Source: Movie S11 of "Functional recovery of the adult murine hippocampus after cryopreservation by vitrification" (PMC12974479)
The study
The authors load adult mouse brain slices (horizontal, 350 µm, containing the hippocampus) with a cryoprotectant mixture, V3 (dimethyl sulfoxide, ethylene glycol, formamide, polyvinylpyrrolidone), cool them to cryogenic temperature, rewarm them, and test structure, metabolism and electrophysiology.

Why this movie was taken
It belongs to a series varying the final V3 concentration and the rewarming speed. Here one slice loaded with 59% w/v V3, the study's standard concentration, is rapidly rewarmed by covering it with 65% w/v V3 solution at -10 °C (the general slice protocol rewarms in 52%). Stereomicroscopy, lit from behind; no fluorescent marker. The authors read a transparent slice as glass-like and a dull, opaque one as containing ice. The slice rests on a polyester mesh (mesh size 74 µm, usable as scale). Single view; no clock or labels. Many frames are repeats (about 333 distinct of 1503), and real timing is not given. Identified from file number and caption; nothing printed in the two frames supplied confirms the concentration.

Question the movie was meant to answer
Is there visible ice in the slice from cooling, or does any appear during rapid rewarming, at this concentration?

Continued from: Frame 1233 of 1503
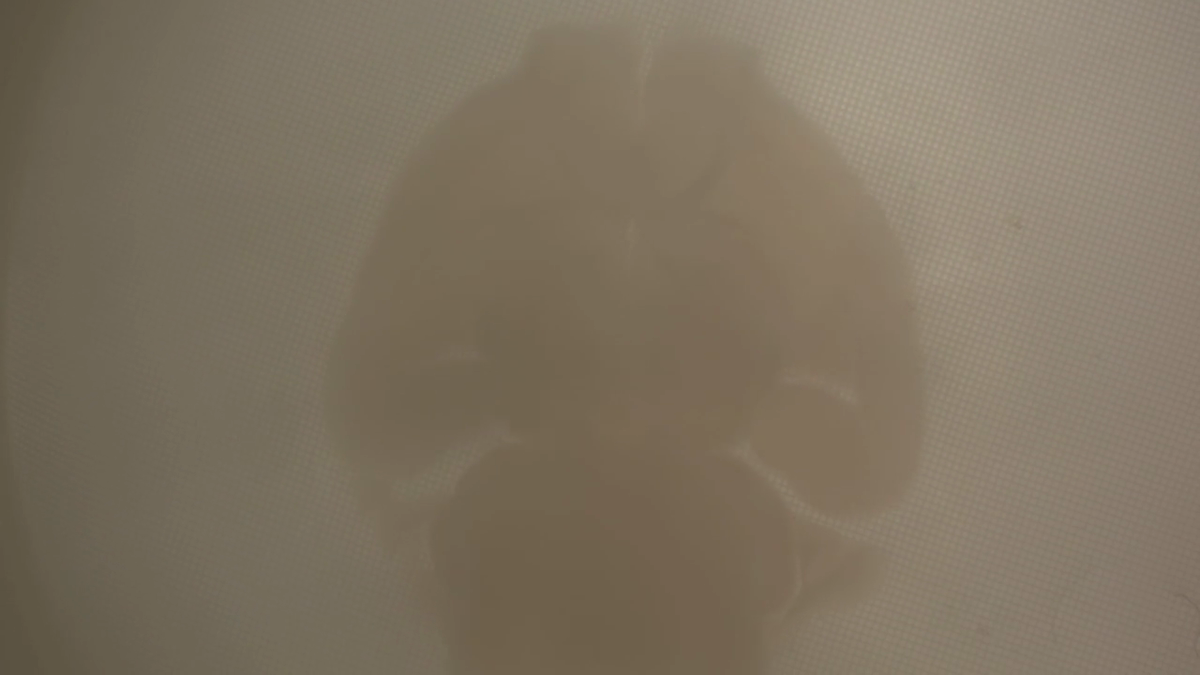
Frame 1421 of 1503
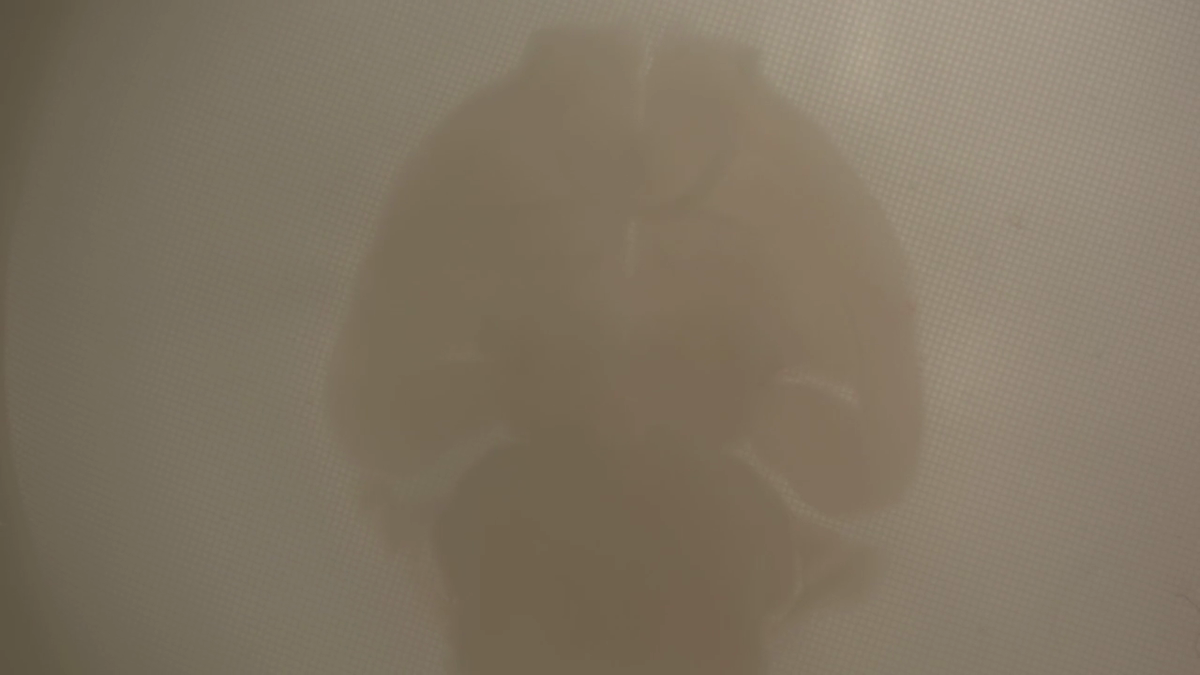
The slice now seems to have settled, with no sign of its water freezing or melting, although the veil or liquid above it still moves. The midline slit, the commissure's forward limb on the better-seen side and that hemisphere's ventricular slit persist with only small fluctuations, and a thin dark line lateral to the slit, probably white matter, shows faintly at times. A bright patch still appears on bare mesh beside the frontal tissue. The opposite hemisphere stays duller, as does the mesh beside it, so residual veil or uneven light explains the asymmetry better than one-sided ice.

If the tissue has reached the bath's temperature, which no frame reports, the dangerous passage for ice growth is over, and this late stability says little about brief, fine ice earlier. The outline and posterior gaps show no gross shrinkage, so any osmotic water loss is too small to see here. The mesh remains hidden beneath the tissue, so the slice is translucent rather than demonstrably ice-free.

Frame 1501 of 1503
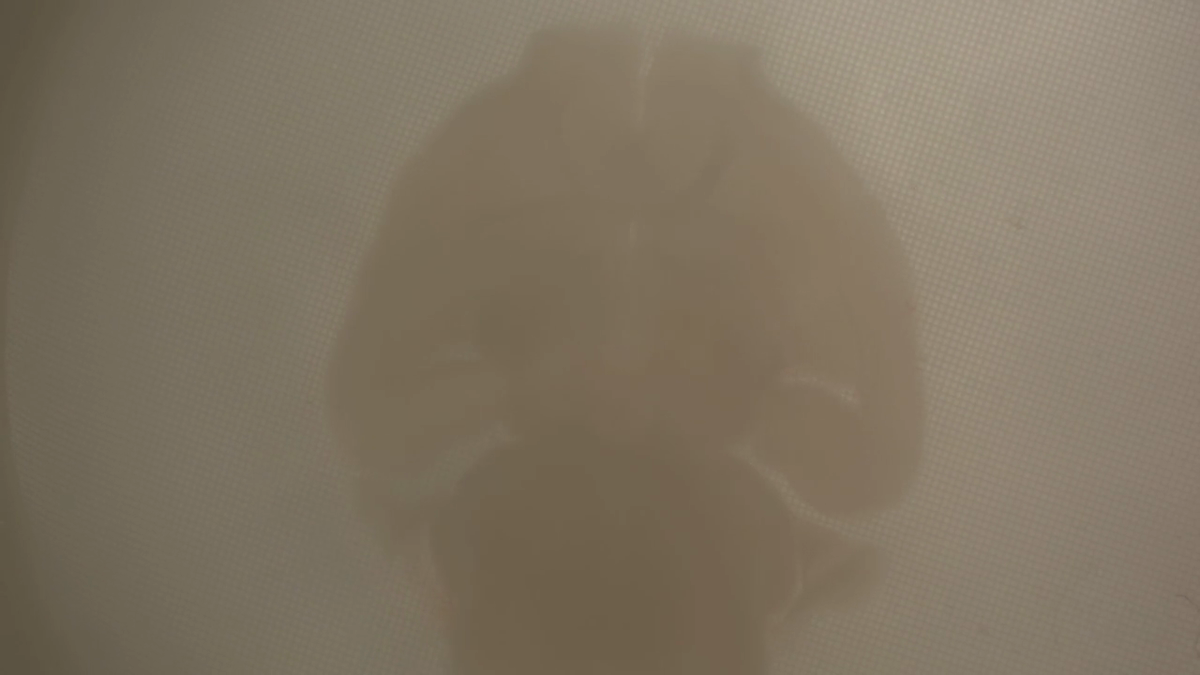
The slice ends the movie without a lasting change, so no visible freezing or melting of its water is under way. The commissure's better-seen forward limb and that hemisphere's ventricular slit persist, the other limb faintly reappears, and the midline slit dims. Bright patches still wander over bare mesh beside the unmoved tissue edge, so the tissue is steady while the veil or liquid above it still fluctuates.

Across the movie, the slice showed no coarse, opaque or mottled ice on arrival and no wave of opacity as the liquid front crossed it or during the probable rewarming that followed. That fits V3 having permeated well enough for cell water to vitrify and pass back through softening without extensive crystallisation. Tissue translucency falls short of proof, because the mesh barely showed through the tissue even before delivery, the veil could have hidden sparse grains after it, and temperature cannot be read here. Nor does it show that membranes, synapses or metabolism survived; that needs the study's other tests.

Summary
A horizontal mouse brain slice had V3 in place of much of its water, so that on cooling its cells should form a glass rather than ice. Rewarming is risky because softened glass lets nuclei grow. Real timing is not given, so frame numbers serve as times. The slice arrived around frame 181. By frames 193-233 it was translucent, with an arched dark tract, probably the anterior commissure, paired ventricular slits and a darker hindbrain, but no opaque or mottled patches. It stayed so until a tool, probably a pipette, appeared by frame 405. Liquid, presumably 65% V3, swept across from one hemisphere (421) to the far margin (about 436), and more was probably delivered at 753-765. Tract contrast then faded and returned repeatedly, while the bare mesh also lost contrast, so drifting vapour or unevenly mixed V3 explains most of it. From about frame 1233 the tissue changed little, though the veil fluctuated. No wave of opacity, convincing clearing or gross volume change was evident.

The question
The movie answers this partly. No coarse or extensive ice was visible from cooling: frames 208-403 show smooth, translucent tissue. None visibly appeared as the liquid front crossed (421-442) or afterwards: dull patches at 753-765 crossed the tissue edge and moved, and anatomy hidden then returned by 857 and at 1233-1501. The study's slow-rewarming movie at 59%, which by its internal anatomy probably shows this same slice, is a useful contrast: there, dark granular mottle spread through the tissue and later vanished. No such mottle was seen here. Fine, even ice is not excluded, because haze and the tool hid parts of the tissue after delivery, brief ice could have been missed, and temperature was not recorded. That the mesh barely showed through the tissue counts for little, since it also stayed faint in that other movie after the ice had gone. The frames do not confirm the 59% loading, and this movie alone cannot compare concentrations.

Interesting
White matter and hindbrain stayed darkest from arrival to the end (frames 193, 1501). Myelin scattering is the likely cause, because in the slow-rewarming movie they were still darkest after visible ice had gone; slower V3 uptake with fine ice is a weaker possibility. I am sure of the pattern and fairly sure of its cause. Comparing the same slices before cooling, after V3 loading and after rewarming, with cryo-X-ray diffraction of each region, would settle it.

The slice's width stayed within about 1% in the stronger bath. Cold, viscous V3 may have slowed water loss, or refraction may have hidden small changes. Confidence is moderate for gross size only; cell volume is unknown. Fluorescent imaging of cell and extracellular volume would test it.

No crack was seen crossing the tissue before or after rewarming, although glass can fracture under thermal stress. The thin slice may relieve that stress. Confidence is low to moderate, because blur hides fine cracks. High-resolution cryo-imaging, then tracing severed axons and vessels, would test it.

